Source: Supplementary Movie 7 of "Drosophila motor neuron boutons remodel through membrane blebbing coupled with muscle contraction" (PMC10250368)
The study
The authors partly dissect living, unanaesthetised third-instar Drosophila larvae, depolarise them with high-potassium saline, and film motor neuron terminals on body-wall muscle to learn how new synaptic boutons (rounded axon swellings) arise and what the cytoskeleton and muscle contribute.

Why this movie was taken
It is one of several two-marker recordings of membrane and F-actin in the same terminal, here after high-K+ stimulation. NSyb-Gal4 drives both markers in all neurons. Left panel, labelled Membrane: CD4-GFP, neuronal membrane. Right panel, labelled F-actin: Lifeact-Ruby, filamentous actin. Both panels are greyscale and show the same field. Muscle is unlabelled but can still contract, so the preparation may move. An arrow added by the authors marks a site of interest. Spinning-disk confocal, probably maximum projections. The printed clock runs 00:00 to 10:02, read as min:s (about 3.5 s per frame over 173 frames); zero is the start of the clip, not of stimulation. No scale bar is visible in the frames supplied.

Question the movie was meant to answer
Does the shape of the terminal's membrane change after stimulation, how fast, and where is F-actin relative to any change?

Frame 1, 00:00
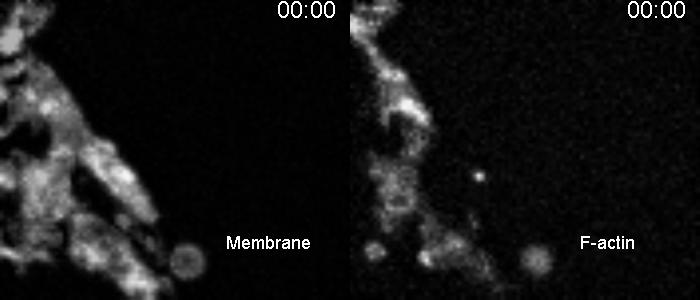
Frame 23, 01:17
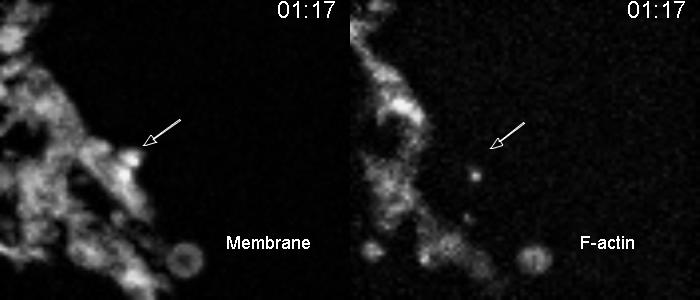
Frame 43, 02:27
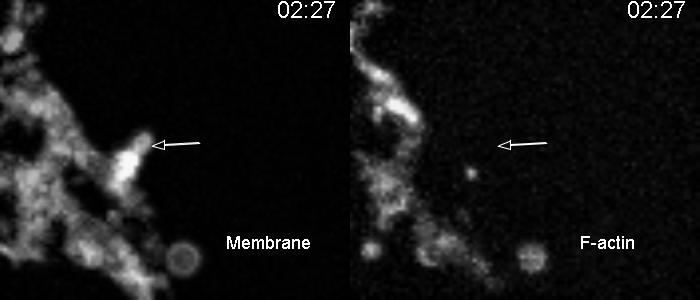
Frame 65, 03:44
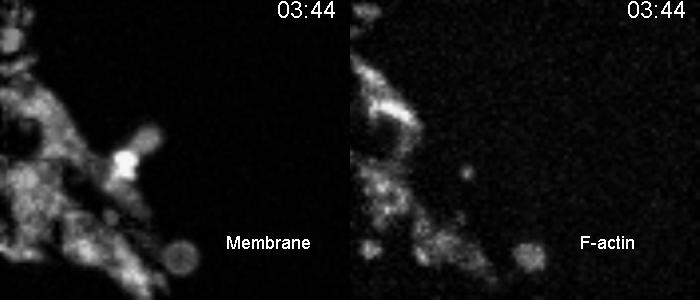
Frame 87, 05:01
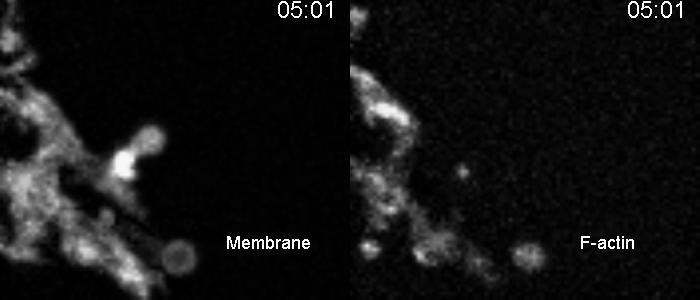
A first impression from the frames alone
A long-lived F-actin punctum precedes the bud, coincides with its base, and later lies toward the base's upstream edge. Frames: the punctum is visible in sampled frames for the whole ten minutes. Comparing panels, it lies close to a bright CD4-GFP patch in the shaft before the nub and beneath the knob at frame 23. By the end it appears toward the edge of the base facing away from the bulb. Established knowledge: endocytic actin patches are generally much shorter-lived, so this persistence is unusual for a single patch. Inference: it could be an adhesion, a stuck endocytic site, an actin-coated organelle or a cortical defect that marks where budding occurs. Coincidence is possible with one event.

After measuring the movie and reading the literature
Long-lived actin spot beside a new bouton
In the one budding event filmed, a single actin spot was there before a nerve ending pushed out a new swelling, lasted the whole ten minutes and ended beside the swelling's base, which the source paper already shows; whether the spot has anything to do with the swelling is untested.

New boutons at the fly neuromuscular junction can swell out as blebs with little F-actin inside. In this movie one such bouton grows from a branch that is almost empty of Lifeact-Ruby except for one bright spot. The first reader said that the spot lasts, comes first, and ends to one side of the base.

Those three points hold for this one event. The spot is fitted in 173 of 173 frames, lies on a CD4-GFP peak before budding, and is not bleed-through. The nub appears about 0.8 µm away, so the spot is beside the origin. Later the spot and base separate by about 13 px.

What cannot be tested here comes before any mechanism: there is one event, no z-data, no second marker and no perturbation. The counts lean against a general role. None of three other actin movies with a traceable site shows an isolated earlier spot, though their mothers are actin-rich. At least five other long-lived Lifeact spots in this movie have no arrowed bud. The authors find puncta at only 26% of bases.

Two measurements went against my first reading. The spot dims by 18% in frames 11-18, around nub emergence, while a neighbouring bouton does not dim; a similar low near frame 64 has no new bud. And the spot does not clearly stay with the parent branch. It moves about as far as the upstream actin hook and a small nearby blob, but about twice as far as the nearest shaft membrane patches. Tissue drag and sliding of the spot are both open.

The spot's lifetime far exceeds the 48 s mean of actin patches at this synapse, so one ordinary endocytic patch is unlikely. A renewed hot spot, a stable trafficking structure, an actin-coated organelle or a probe aggregate all remain.

The core is already in the source paper. Figure 2c shows the spot before the bud and left of the base at the end; the legends of Figure 2e and Supplementary Figure 6b say that it persists. One caution is added: Supplementary Figure 6b plots axon-line F-actin rising and falling, whereas the tracked spot stays roughly flat in that window and fixed positions rise and fall as it drifts through. That curve may therefore be largely movement, not assembly (inference).

The deciding test is to map spots before stimulation in many terminals and compare where buds arise with matched random positions.

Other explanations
1) Chance proximity, 40-50%, compatible with the above. For: a random bud on the roughly 100 px shaft falls within 8 px along its axis about 1 time in 6 (my estimate), before allowing for a chosen example. Against: only one clear spot in the shaft; authors find puncta in 40% of threads and about 17% of single-bouton events (bars read by eye).
2) Siting structure (adhesion, cortical defect, trafficking site), about 15%. For: precedence, CD4 peak, 18% dip near emergence. Against: offset, no perturbation, dip seen once.
3) Single ordinary endocytic patch, about 5%.
4) Lifeact aggregate or actin-coated organelle, about 25%: would persist and could move on its own; not excluded.
5) Spot sliding upstream within the shaft, about 40%, versus carried by parent tissue, about 40%, else unresolved: hook and blob move with it, but mid shaft, distal shaft, mid terminal and lower branch do not. CD4 patches change shape, so neither is shown.
6) Another process above or below: no z-data; not excluded.
7) Bleed-through or misregistration: excluded.

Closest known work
PMC10250368 (source, opened): same event, pre-bud frame, persistence at base, frequency. PMC8321554 (opened, passages): NMJ actin patches including Lifeact::Ruby, mean 48 ± 46 s at 0.25 Hz; no budding. PMC6709223 (opened, actin hits only): ghost bouton growth; no persistent base punctum in those passages. PMC8253594: search abstract only. The GFP-Moesin report (ref 14) was not opened. Left as new: measured lifetime, nub distance, late offset, and the drift caution about Supp Fig 6b.

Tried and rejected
Bleed-through and misregistration: rejected. Replacement of the spot: no gaps or jumps at 3.5 s sampling. Unique persistence: rejected, at least six Lifeact spots including this one linked for 120-173 frames in Movie 7 and six for 116-220 in Movie 8; the linker may switch in dense actin. Staying with the parent branch: withdrawn after a check. My earlier statement of no intensity change near budding: withdrawn. Unused: windowed correlation tracker in a check (recovered only about half the known motion); proximal-shaft track (correlation about 0.7); edge profiles touched by the arrow and misplaced bulb regions; base centroid before frame 25. A check stopped before its tracking part. Frame 43 bulb Lifeact of 12.6 is probably the arrow overlay; frames 87 and 173 give 0 and 3.

